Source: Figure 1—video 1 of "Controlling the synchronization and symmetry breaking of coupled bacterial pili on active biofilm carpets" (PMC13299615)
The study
The authors grow biofilms of the bacterium Pseudomonas nitroreducens on agar plates and film their surfaces by time-lapse light microscopy. They combine imaging, comparison of strains and mutants, and numerical models to study how the bacteria in a dense colony move.

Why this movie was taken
It is part of the basic description of the untreated biofilm and goes with Figure 1a. Drops of an overnight culture were placed on 1.4% nematode growth medium (NGM) agar, with humidity kept at about 80%. No fluorescent signal is shown. Imaging was by oblique or polarised illumination, which is sensitive to surface topography, so dark and bright lines reflect surface shape, not a label; which of the two was used here is not stated. Single panel; the text indicates that the colony edge is to the right and the centre to the left. The methods give 10 s between images in general, but not specifically for this movie. There is no printed clock or scale bar.

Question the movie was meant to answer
Does the biofilm surface change over time, and if so how, and does this differ between regions of the colony?

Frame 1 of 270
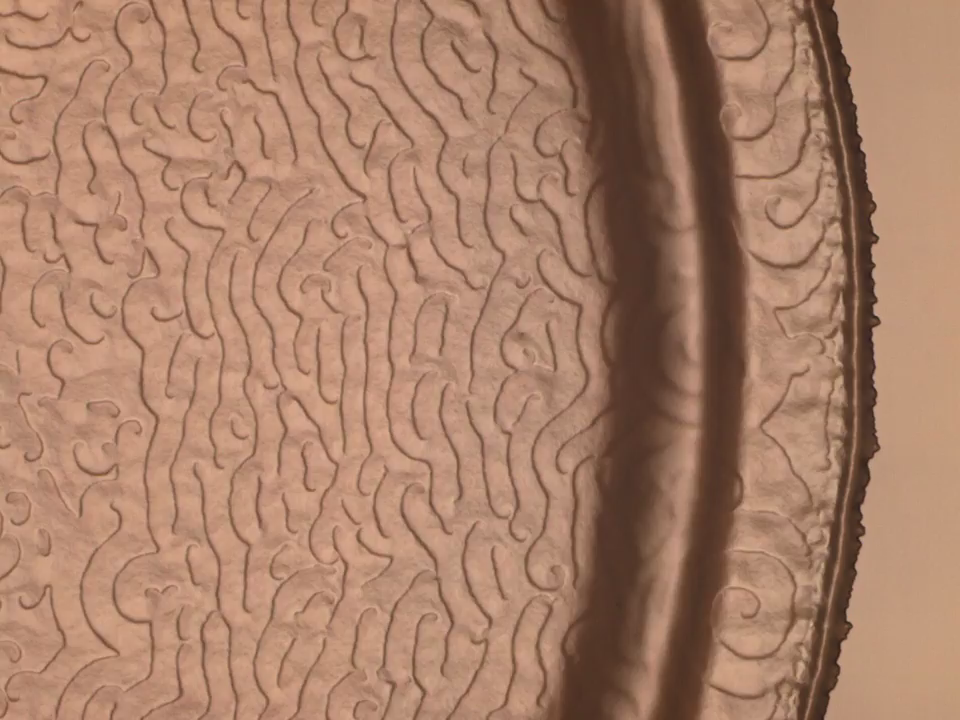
The colony is a dense community of rod-shaped Pseudomonas nitroreducens cells, normally held in secreted matrix, drawing nutrients from the agar below and oxygen from the air above. Growth thickens and spreads such a colony, while in related pseudomonads flagella and retractable type IV pili also let cells move or pull on neighbours. The experiment asks whether the packed cells stay put or move collectively, and whether this depends on their place in the colony.

The colony is already established and regionally organised. Its surface carries narrow relief lines, each probably a line where many cells are displaced or tilted together. Toward the centre these are short, broken and hooked; farther out they become long, roughly evenly spaced and mostly parallel to the edge. A broad, steep-sided ridge follows, perhaps marking the original drop's rim, where cells often accumulate. Beyond it, the younger outer zone carries wider arcs and spirals, ending at a thick margin with small bumps, probably local outgrowths.

Free ends curling into spirals suggest travelling waves, as in excitable or oscillating systems where neighbours trigger or entrain one another. Static wrinkles, buckled by growth against the agar, could look similar. One frame cannot show motion: waves should travel and spirals rotate within minutes, whereas wrinkles should largely persist.

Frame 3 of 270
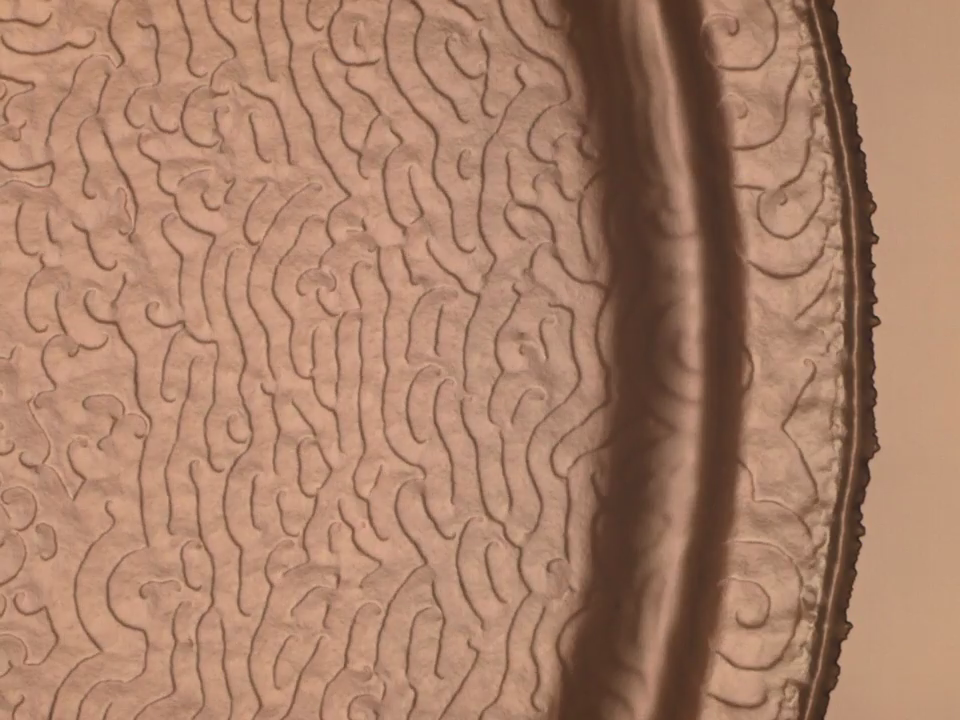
The colony surface is active: its relief lines travel as waves, which argues against the static growth wrinkles I considered earlier. The ridge, margin and bumps stay in place while the lines shift, so this is not stage drift.

Direction depends on region. Inside the ridge, the long fronts move a short way toward the colony centre. In the outer zone, arcs spread away from their spiral cores, partly toward the edge and partly along the rim toward the next spiral, and a small loop appears and swells against the ridge's outer flank. Spiral arms turn and widen. One front meets a neighbouring spiral and the two lines reconnect, and an angular line nearby largely disappears. Breaking and rejoining suits colliding waves better than folds in a stiff matrix.

Probably neighbouring cells pull or tilt in sequence, perhaps with retractable type IV pili, passing activity on without being carried far themselves. The relief cannot show individual cells or this machinery. At the usual 10 s per image, this took about 20 s, too fast for growth to explain.

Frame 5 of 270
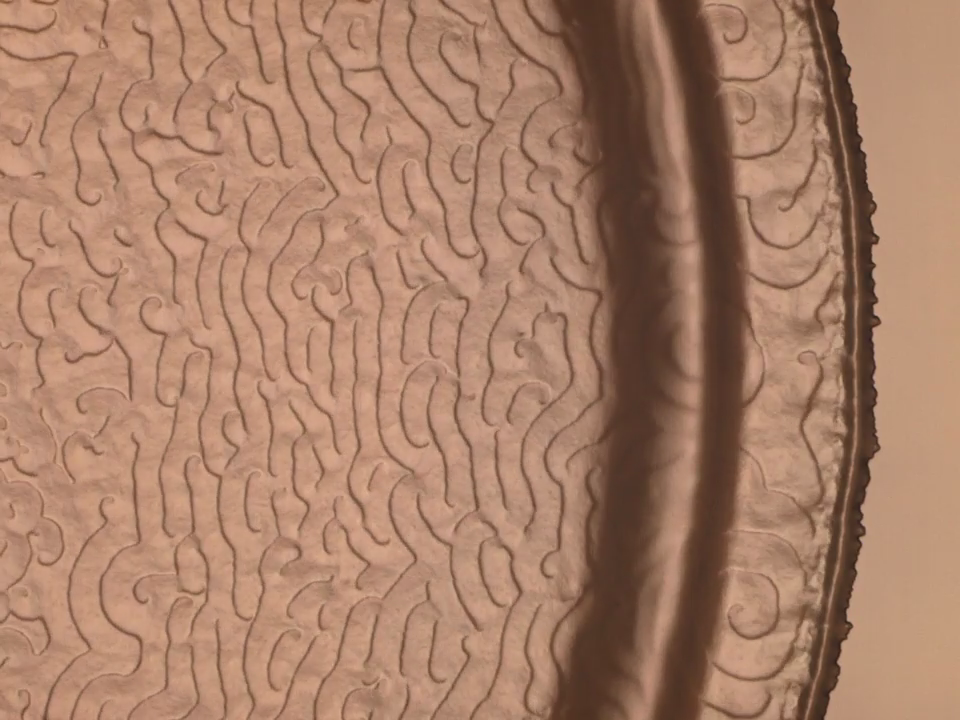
The biofilm keeps producing waves from persisting spiral cores, the behaviour expected if each core acts as a pacemaker for surrounding cells. In the outer zone, one spiral's inner tip stays near its core while its arm swings toward the colony edge and the arc ahead moves on; the small loop on the ridge's outer flank keeps swelling. Nearer the margin, an angular front straightens as it advances, and its free end curls into a hook, perhaps the start of another spiral.

Inside the ridge, long fronts again shift slightly toward the centre, while one angular front joins a neighbour to form a squared cap. Reconnection therefore occurs in both regions. The faint arcs on the ridge crest are active fronts too: they curve around a core on the crest's outer side and move inward across the crest toward the inner flank. The ridge is thus not a dead barrier; its cells carry waves and appear to hold a rotor of their own.

Probably active cells need time to recover before responding again, which would keep successive fronts apart; these frames do not test that.

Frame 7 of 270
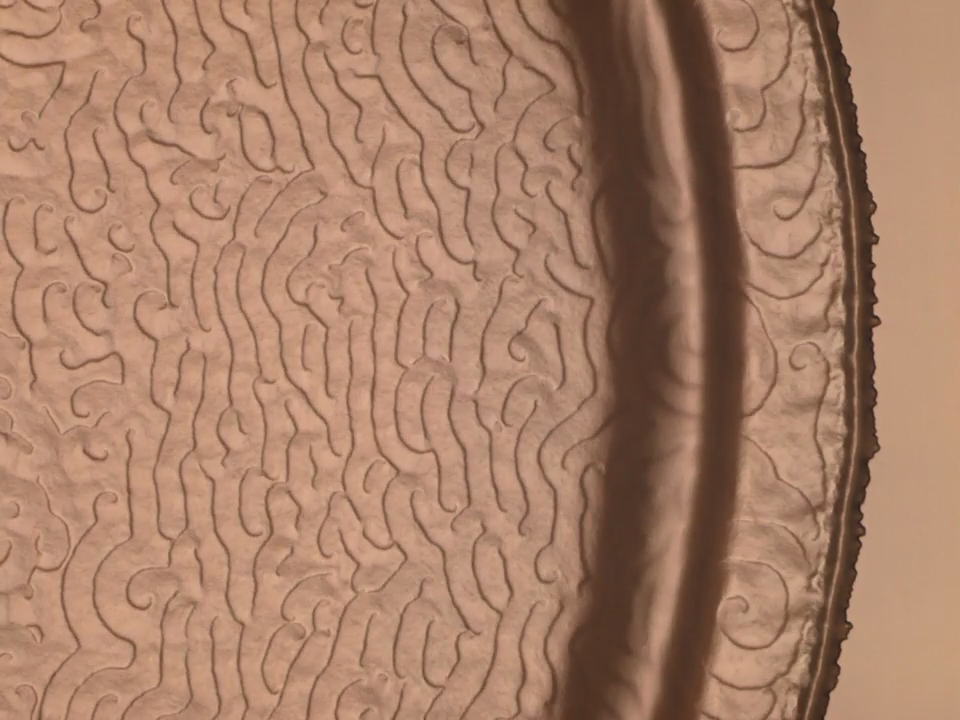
The biofilm's wave sources look self-sustaining, while the fronts between them keep being remodelled. Near the margin, the hooked free end I flagged has wound into a small, rounded spiral tip, supporting the idea that a broken front can become a new rotor. The larger outer spirals keep turning, and the loop on the ridge's outer flank has spread further toward the edge.

Just inside the ridge, the squared cap was short-lived: it has split, leaving a hooked core and a separate arm. Farther inward, two neighbouring fronts now nearly enclose an oval. Probably a front fails where the cells ahead are not ready to respond, leaving ends free to curl or rejoin.

A curved front also comes clear of the ridge's inner flank, heading toward the centre. Both flanks thus release waves in opposite directions because sources sit on the ridge: the rotor on the crest sends fronts inward across it and outward as the swelling loop, and a spiral at the ridge's outer edge likewise feeds fronts back across it. Cells throughout the ridge therefore take part, even where its dark sides hide the relief.

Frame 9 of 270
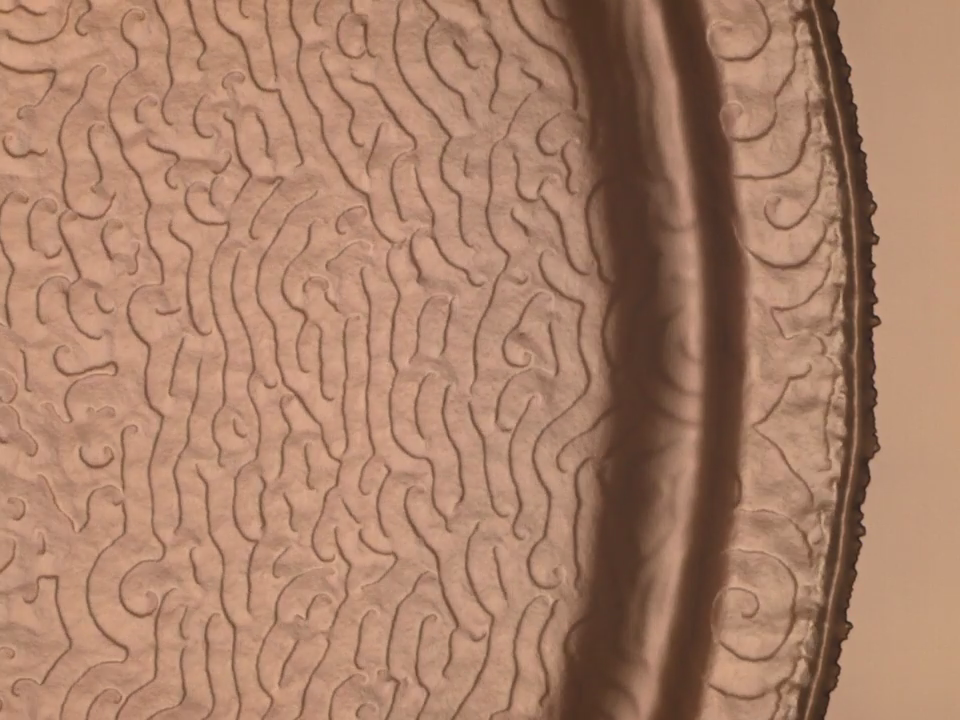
Colliding waves in the biofilm's outer zone cancel locally and splice what remains, and this completes one turn of a repeating cycle. The loop spreading from the ridge reaches the small spiral near the margin; by the next image, their facing fronts are gone and the spiral's rounded tip is lost, leaving short, kinked ends. Almost the same kinked ends and V-shaped junction stood here in the first frame, so the small rotor's collapse probably recurs roughly every eight frames, or about 80 s at the usual 10 s interval, rather than ending it.

Waves that simply added together would pass through each other, as ripple crests of Myxococcus appear to do (PMC3459850), so this supports a nonlinear medium. Probably each front leaves briefly unresponsive cells behind it, so two meeting fronts have nowhere to go; coupled oscillating cells could give the same result.

The large outer spirals have also returned to nearly their first shapes. Inside the ridge, long fronts continue their small steps toward the centre but are slightly short of a full cycle, so the rhythm there is probably a little slower.

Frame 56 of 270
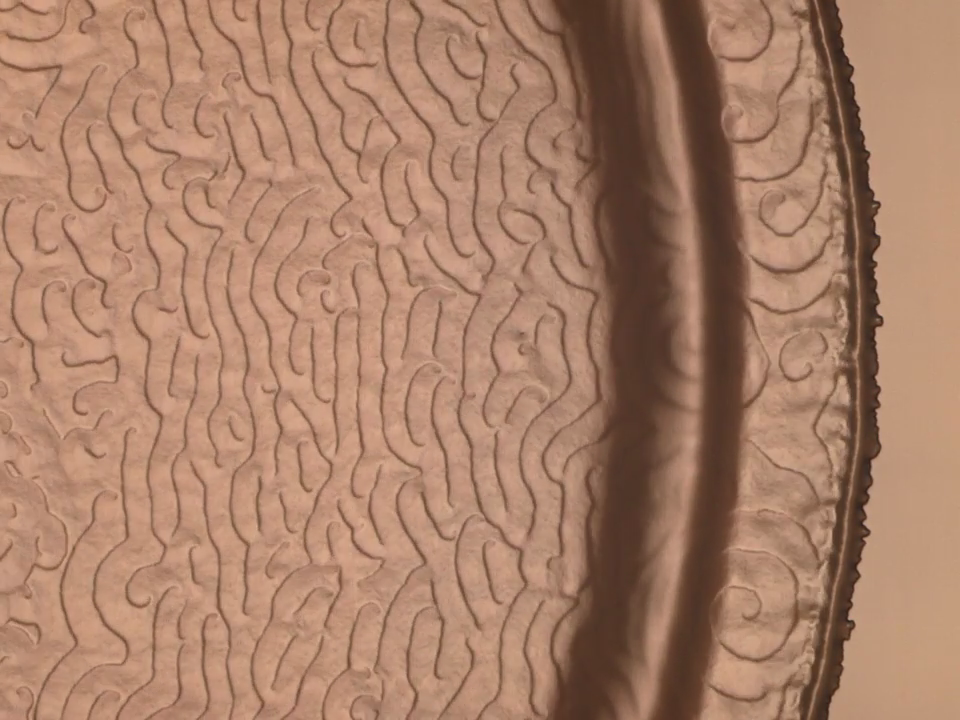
The biofilm is running a repeating rhythm anchored to fixed sites, but different regions keep different time. Since the last note the outer rotors have completed about six cycles, roughly 78 s each at the usual 10 s interval. Fronts just inside the ridge take about 86 s, and those nearest the centre nearly 100 s, so the regions have slipped out of step by about one cycle. In the outer zone, the same spiral cores still sit beyond the ridge, and the cores inside it persist too, including the squared hook nearest the centre. Cells around each core probably re-excite one another in a circuit, pacing their neighbours; local differences in the biofilm may pin the cores.

The small rotor near the margin is again meeting the loop from the ridge, confirming a recurring collision. They now meet somewhat nearer the ridge than before, so the rotor has gained a little ground.

The ridge has not moved, but the margin has crept outward, widening the outer zone by about 2%. The colony therefore spreads slowly while waves recur, although net movement of individual cells remains unresolved.

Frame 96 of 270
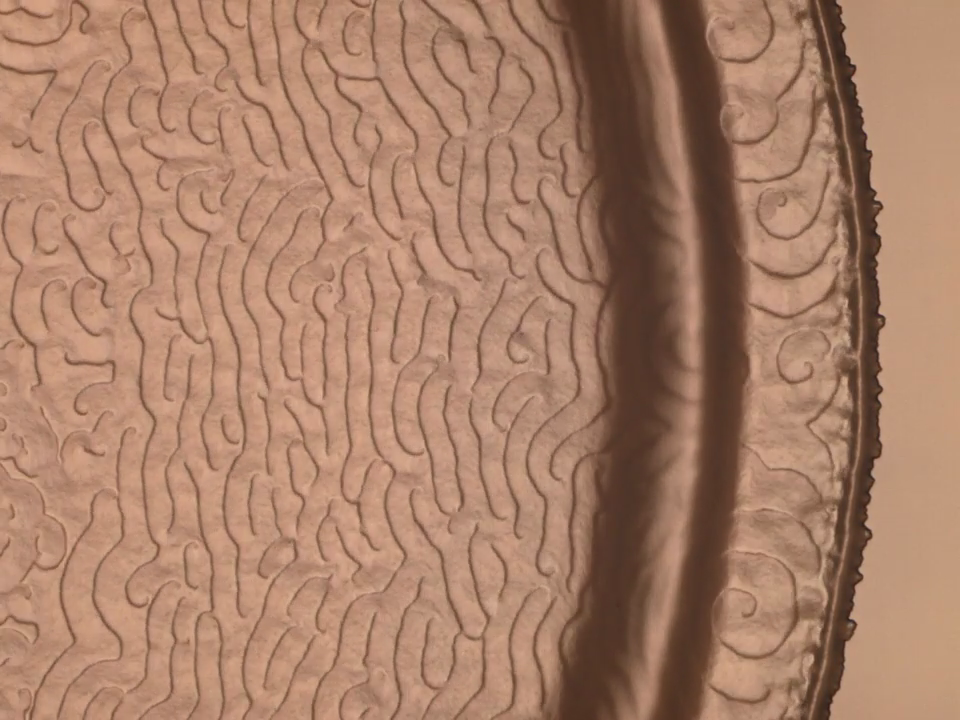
The biofilm keeps almost the same wave circuits over another 40 frames, from the rim to the zone nearest the centre. Cells there return to the same squared hook, the U-shaped front above it and their neighbouring curls almost exactly, because 40 frames is close to four of their cycles, each nearly ten frames (roughly 98 s at the usual interval).

Between this zone and the ridge, the match is poorer, but this is a difference of timing rather than rewiring. Fronts midway need about nine frames per cycle, or 90 s, so they passed their frame 56 shapes around frame 92; those by the ridge, at about 86 s, did so around frame 91. Rhythm thus slows steadily toward the centre, perhaps following thickness, nutrients, oxygen or moisture.

Outer rotors remain at their sites, repeating in about 78 s, and the small one near the margin now grows a longer arm before it meets the ridge's front. The ridge has not moved, while the margin has advanced to widen the outer zone by about 3-4% since the start.

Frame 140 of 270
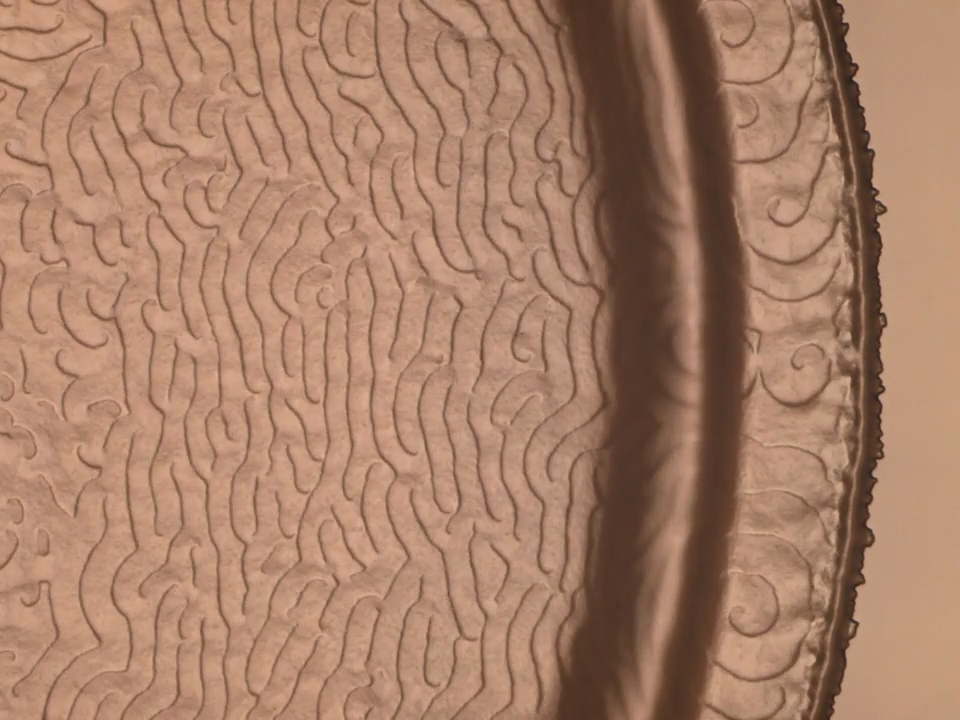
The biofilm's rotors remain at the same sites, each repeating a fixed sequence of collision and repair. Beyond the ridge, a spiral's growing arm meets a front arriving along the zone from its neighbour; the two join, the outer part leaves as an arc, and a hooked tip remains to wind up again. The small rotor near the margin goes through similar steps. Its junction with the loop by the ridge flank is back after eight frames, but now lies almost against the ridge: the rotor's coil fills ground the ridge's waves used to cross.

The two flanks do not share a rhythm. Outer rotors cycle in about 79 s at the usual interval, whereas the crest rotor and the fronts just inside the ridge take about 85 s, a small gap that adds up to more than a full cycle by now. A faster rotor meeting a slower one should gain ground each cycle, which fits this advance.

Inner cores persist but have drifted slightly toward the centre, and inner fronts lie closer together than at the start. The margin has widened the outer zone by about 5%; the ridge stays put.

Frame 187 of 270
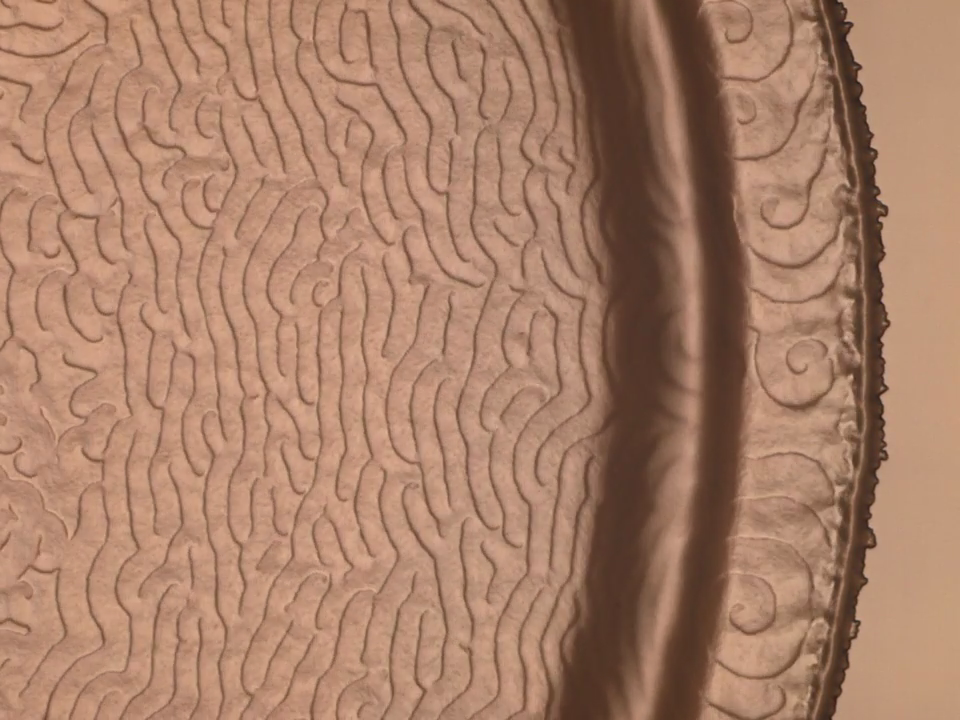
The small rotor near the margin has taken over its stretch of the outer zone. Since the last note, the loop that used to swell from the ridge flank emerged later and smaller each cycle, last bulging out around frame 171; the rotor's arm now winds into a nearly closed coil that reaches the ridge. Cells by the flank, once paced at about 84 s by the crest rotor, now repeat in about 80 s with the faster rotor, which itself takes about 77 s. Faster pacemakers are known to displace slower ones in other excitable or oscillating systems.

Repair remains part of each cycle. This rotor and its neighbour meet surrounding fronts at about the same time, break and rejoin, and leave hooked tips that rewind within a few frames. The two keep nearly equal time, while spirals farther along take about 79 s and slowly fall behind, so coupling along the rim appears weak.

Inside the ridge, cores and front paths persist, with timing explaining most differences, but fronts have kept drawing closer together. The margin has widened the outer zone by about 7%.

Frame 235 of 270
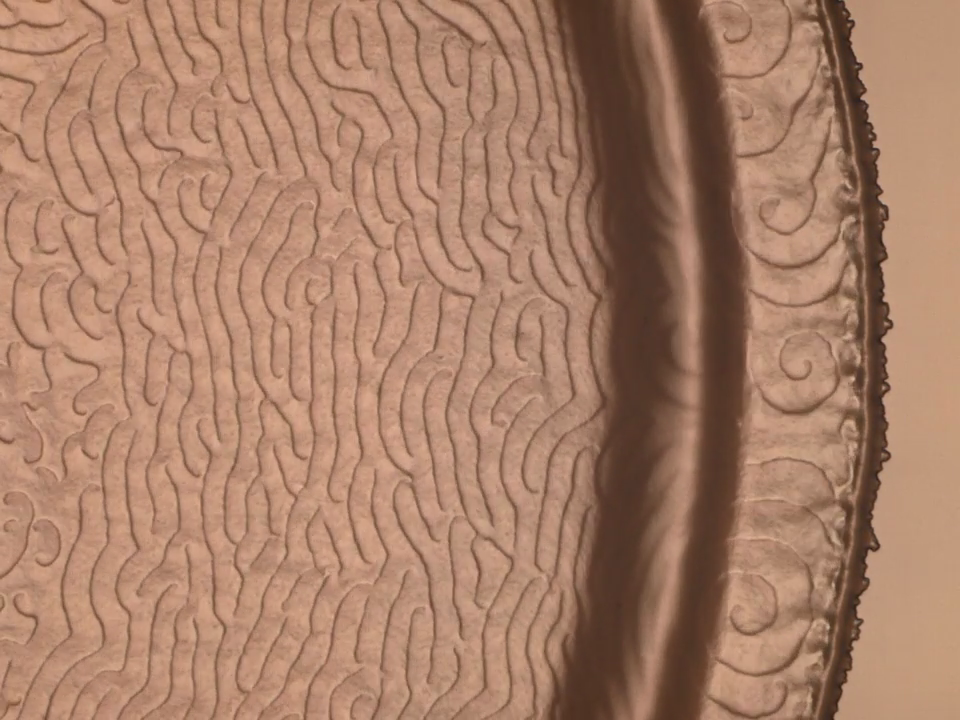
The biofilm's outer rotors are still running from the same sites, but only some keep step. The formerly small rotor and the spiral beside it both reach their frame 187 shapes again at about frame 234, holding their relative timing to within about a tenth of a cycle over six cycles. Their period is slightly under eight frames, or about 78 s at the usual interval. Other spirals along the zone are slower, about 80 s, and lost roughly a fifth of a cycle over the same time. Exchange of waves could hold the first pair together, although nearly identical intrinsic rhythms would also keep them in step.

Each cycle winds gradually and breaks quickly. Both arms widen over several frames, meet neighbouring fronts and, within a frame or two, are cut and rejoined, leaving tips that rewind.

Inside the ridge, cores persist, while those between the ridge and the central zone have been creeping inward as the fronts crowd together. Nearest the centre, a pair of facing curls now occupies a formerly irregular patch, probably a different phase of the same circuit. The ridge has not shifted, but the margin has now widened the outer zone by nearly 9%.

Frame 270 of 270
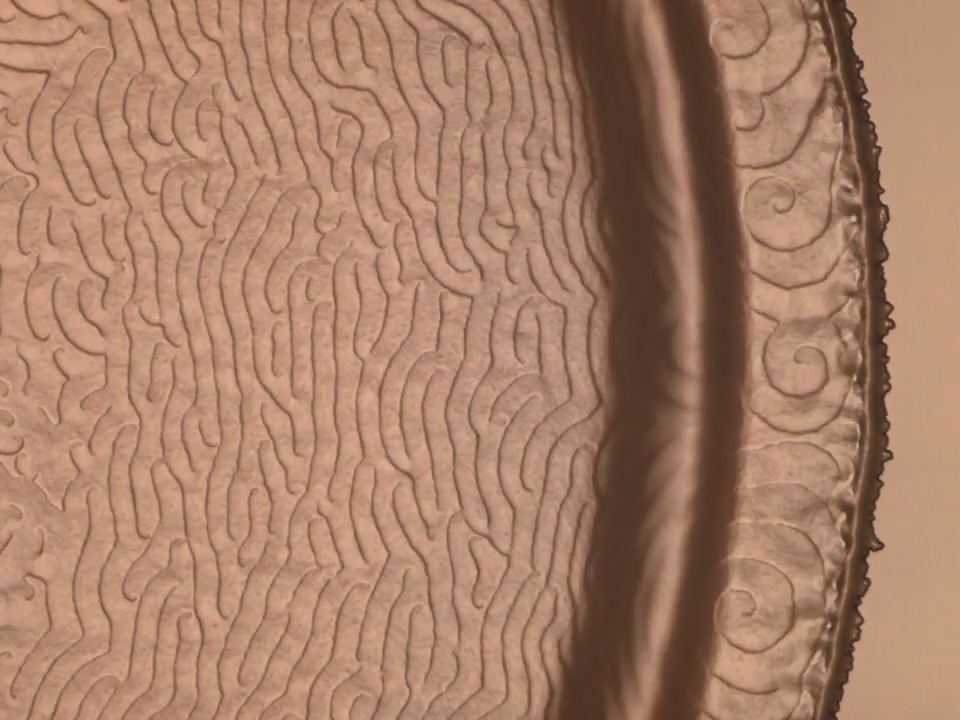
The biofilm's neighbouring rotors stay at their sites and stay in step. The two midway along the outer zone both regained their frame 235 shapes at frame 266, after four cycles of about 7.75 frames, or 77 s at the usual interval. Their different shapes now simply reflect a half cycle more: one arm is nearly closed and the other is well coiled. Spirals farther along the rim run a little slower, about 80 s, and the crest rotor slower still, about 87 s, so each core probably sets a local pace that colliding fronts alter only weakly.

Each rotor is again cut within about one frame, then rewinds over most of its cycle.

Inside the ridge, cores and hooked fronts persist. The facing curls nearest the centre came back around frame 264, three of their slower cycles on, and are absent now, so they are one phase of a lasting circuit. Over about 45 minutes, inner fronts have packed about a fifth closer together, and the margin has advanced by roughly a tenth of the outer zone's width while the ridge stayed put. The cellular driver remains unidentified.

